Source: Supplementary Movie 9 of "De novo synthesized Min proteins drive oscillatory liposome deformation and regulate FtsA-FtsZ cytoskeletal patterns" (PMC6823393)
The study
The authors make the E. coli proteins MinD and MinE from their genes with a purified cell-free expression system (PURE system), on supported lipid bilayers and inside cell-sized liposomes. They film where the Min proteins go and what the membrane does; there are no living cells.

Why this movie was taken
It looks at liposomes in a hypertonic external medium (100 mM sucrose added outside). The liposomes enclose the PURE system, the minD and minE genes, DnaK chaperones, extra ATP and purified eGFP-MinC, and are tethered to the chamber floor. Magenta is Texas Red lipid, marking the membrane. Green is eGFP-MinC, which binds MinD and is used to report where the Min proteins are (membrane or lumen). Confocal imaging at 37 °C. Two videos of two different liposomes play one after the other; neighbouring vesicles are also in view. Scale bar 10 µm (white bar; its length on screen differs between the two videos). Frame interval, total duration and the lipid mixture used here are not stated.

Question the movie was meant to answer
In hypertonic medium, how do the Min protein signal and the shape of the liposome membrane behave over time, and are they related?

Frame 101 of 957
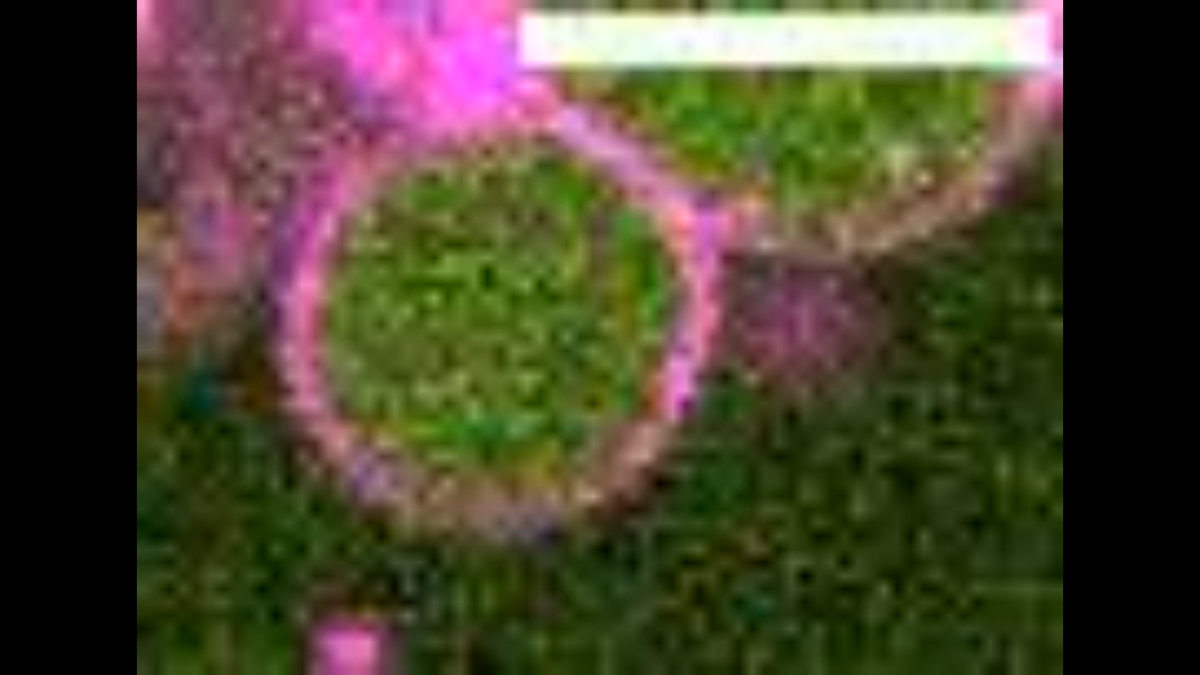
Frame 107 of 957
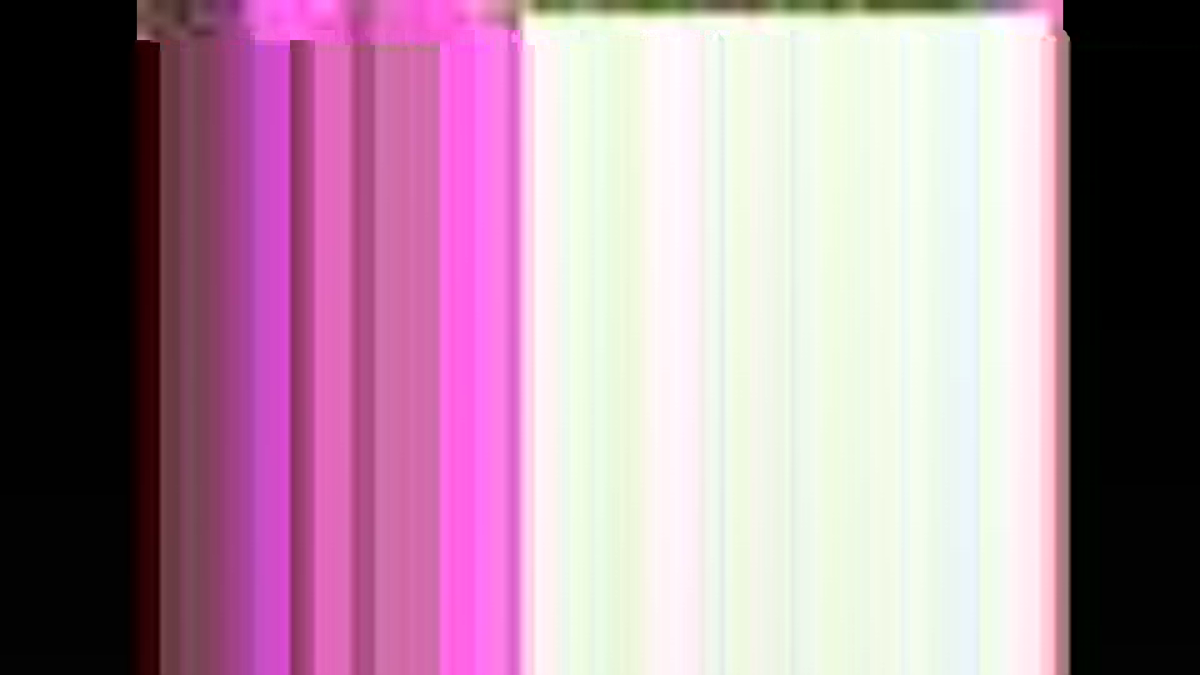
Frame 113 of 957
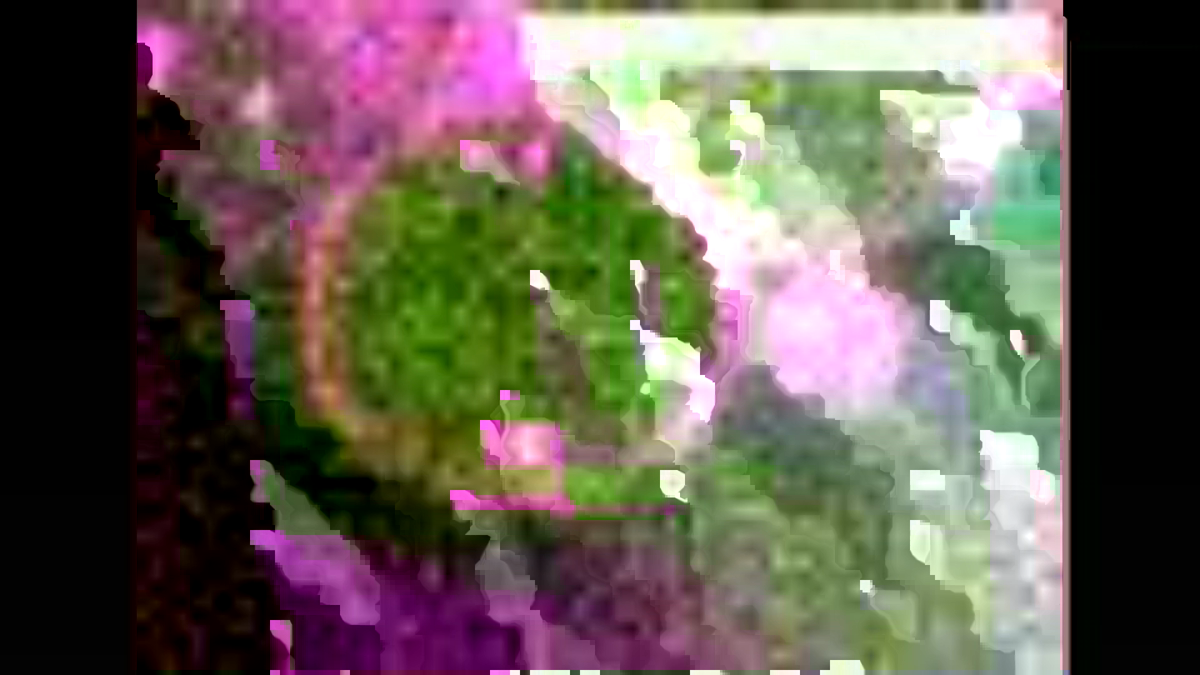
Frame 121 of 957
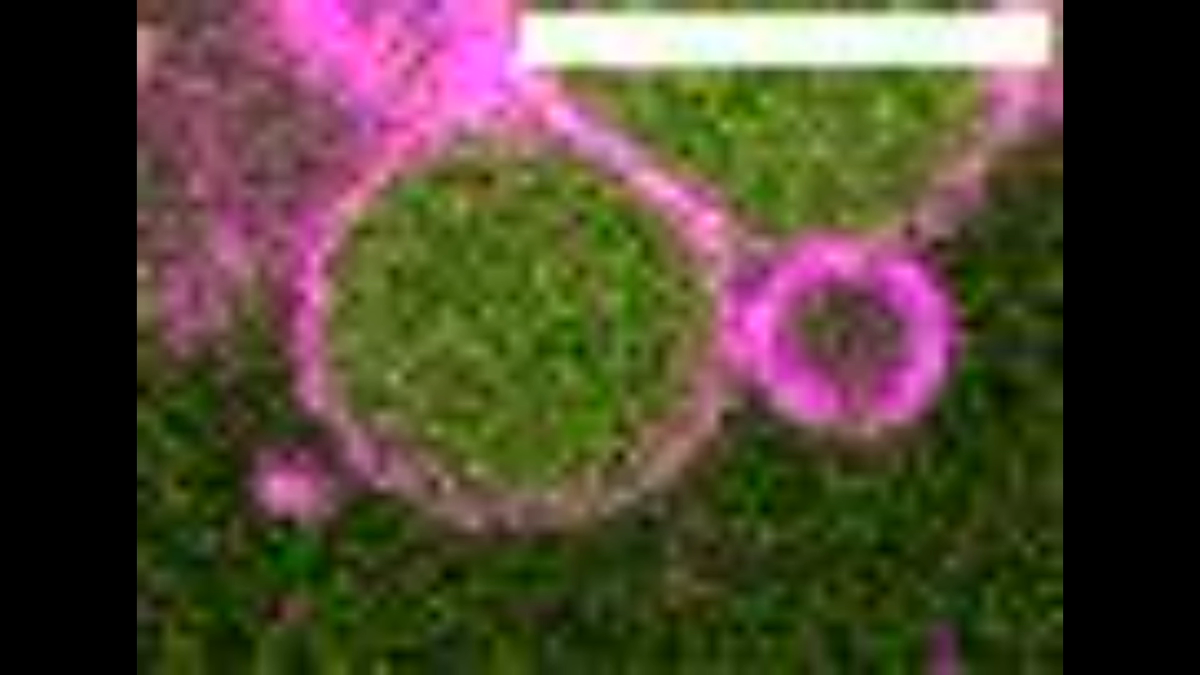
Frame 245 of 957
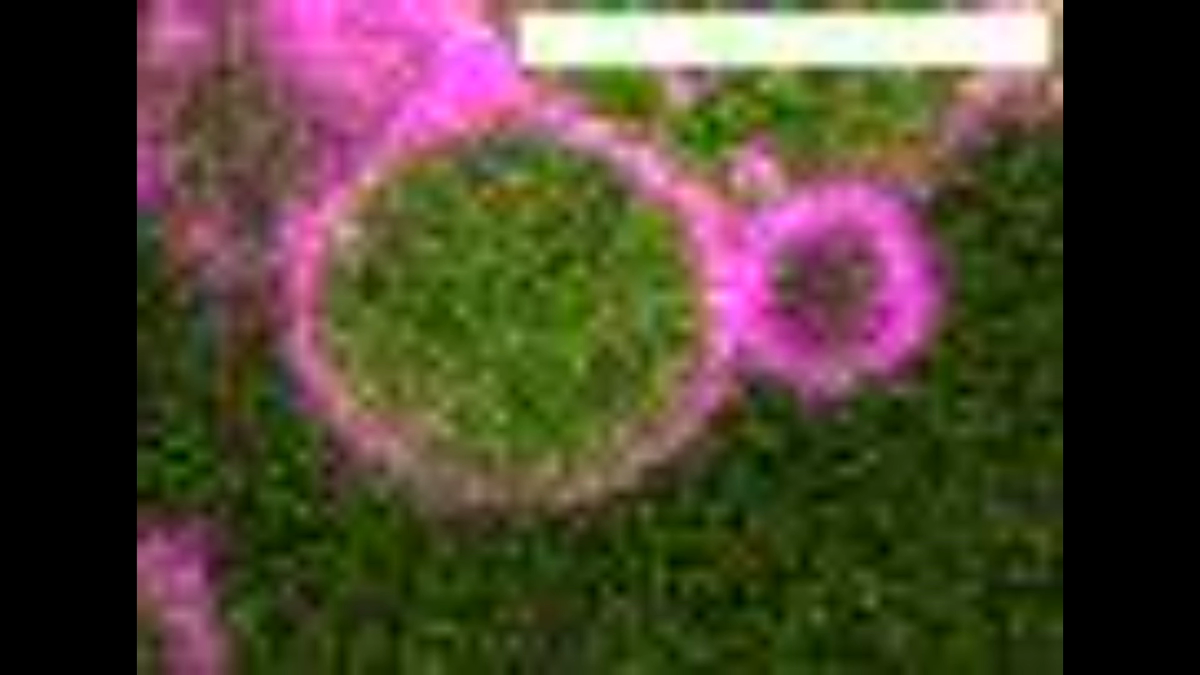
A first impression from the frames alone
Deformation may be a transient of nearly fixed length, set off by Min binding but not by how long Min stays bound. Seen: in the first liposome eGFP-MinC is on the rim for only about two images per event, yet the outline takes roughly 18-26 frames from binding onset to look nearly round again (23-41, 137-163, 197-223, 263-281). In the second, MinC stays bound for about half of a 115-120 frame cycle, yet the shape recovers in roughly 24-30 frames (539-569, 659 to about 683-689) with the rim still fully coated. The first therefore seems to lag release and the second to precede it, although both relax over a similar number of frames. Inference: the membrane responds to the change in bound MinD and then adapts, for example through surplus area moving into buds, relaxation between leaflets, contact rearrangement or water flow. A model in which bound amount sets shape directly would not give this. Caveat: the two videos may have different frame intervals, and each image is held for about 6 frames.

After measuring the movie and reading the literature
Vesicle shape change shows no fixed duration
One protein-filled vesicle stays deformed slightly longer than the Min proteins sit on its membrane and another rounds up while still coated, but a set deformation time is not supported, because a third vesicle stays elongated through all eleven bindings measured and the second hardly deforms at its later ones.

What could not be tested comes first: the second liposome's frame interval and its shape in depth are unknown, no MinD-only binding onset is filmed, and no second hypertonic movie exists.

The first reader saw one liposome stay misshapen after the Min reporter left its membrane and another round up with the reporter still on it, and proposed that binding sets off a deformation of roughly fixed length.

The timings are largely real. In the first liposome MinC leaves the lumen for about two images per pulse, while the outline stays elongated for three or four, in 4 of 4 events. In the second, MinC stays on the rim about nine images, yet in the two strong events elongation falls by half after three to four and a half, with 4-11% of the lumen signal returned. Overlays and frames agree.

The proposed rule is not supported. The next two bindings in that liposome reach aspect ratios of only 1.15 and 1.08 against a resting 1.05, so binding does not reliably set off the transient. In Supplementary Movie 8, one isotonic liposome remains strongly elongated into the last third of binding in 11 of 11 cycles, without decay. Its elongated time rises with its bound time (slope 0.82, r=0.93), but this leans on three short early cycles: among the other eight the correlation is not significant, and at one cut-off it disappears in the full set too. Movie 8 therefore argues against a common fixed duration, and against rapid adaptation in that vesicle, but does not by itself prove proportionality. Fig. 5b shows the same plateaus.

One panel of Supplementary Fig. 10 matches the first liposome at 0.5 s per image. The second matched none, so similar durations in images cannot be converted to seconds.

My reading is that shape follows bound protein with a short lag in two of three liposomes, and that the second hypertonic liposome loses the ability to stay deformed. Why is untested. Small vesicles inside the rim and a separating neighbour hint at lost spare membrane or contact; adaptation, out-of-plane shape and unlabelled MinE remain open. Section area falls during deformation in the second liposome but is mixed in the first.

The authors already state that liposomes become stable spheres after a few pulses with Min still bound. What remains is rounding inside a single cycle: two events, one liposome. Fu et al. report MinD-following extension where adhesion decides relaxation. The beating-vesicles paper could not be opened.

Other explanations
(1) Fixed-length transient set off by binding (first reader). For: 3-4 image responses in both videos; the later 8 Movie 8 cycles cannot exclude a constant. Against: Movie 8's first three cycles are shorter in both measures, its elongation is far longer in images (9-16), and video 2 bindings 3 and 4 give little or none. A fixed length specific to each vesicle is weaker but not fully excluded. About 10%.
(2) Adaptation (leaflet relaxation, water flow) in video 2 only. For: both strong events round under constant rim signal. Against: no decay in 11 of 11 Movie 8 bindings, though conditions differ. About 25%.
(3) Out-of-plane shape: video 2 looks round in section but is still deformed in z. For: section area falls to 0.86-0.94 of rest near peak deformation and returns. Against: video 1 is mixed (0.85-0.91 in event 1, 0.97-1.12 in events 2-4), so this is no general sign. About 20%.
(4) Unlabelled MinE sets shape, so MinC is the wrong clock. The paper suggests a MinE contribution; untestable here.
(5) Segmentation or display artefact: overlays fit, scatter 0.03, video 1 counts stable to cut-off. Rejected for the timing; video 2 counts do depend on cut-off (1-5 images).

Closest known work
Nearest: PMC6823393 (source, opened). Same liposomes; elongation plotted against lumen signal; relaxation to a sphere with protein still bound after several pulses is stated. Left over: rounding inside a single binding cycle, 2 strong events in 1 liposome.
PMC7986748 (Fu et al. 2021, passages opened): MinDE oscillations reversibly stretch tubes, length following membrane-bound MinD; suspended structures relax back, adhered ones do not; buds form. Same: amount-following deformation, role of adhesion and membrane reserve. Differs: supported open membranes; no early relaxation under a constant coat in the passages read.
Beating-vesicles paper (source ref. 21): not found in searches, not opened, so its within-cycle timing is unchecked.
PMC6096984 (photoswitch area increase and budding): abstract only; an analogue.

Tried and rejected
The first contour tracer cut off pear necks and leaked along the scale bar; replaced. Watershed crashed. The first Movie 8 run returned nothing; redone smaller. My first draft called Movie 8's duration scaling decisive; the robustness run shows it leans on three early cycles, so I now rely more on the lack of decay. The draft's statement that section area falls while elongated holds for video 2 and video 1 event 1 only. Intervals: 0.5 s per image likely for video 1; none found for video 2.

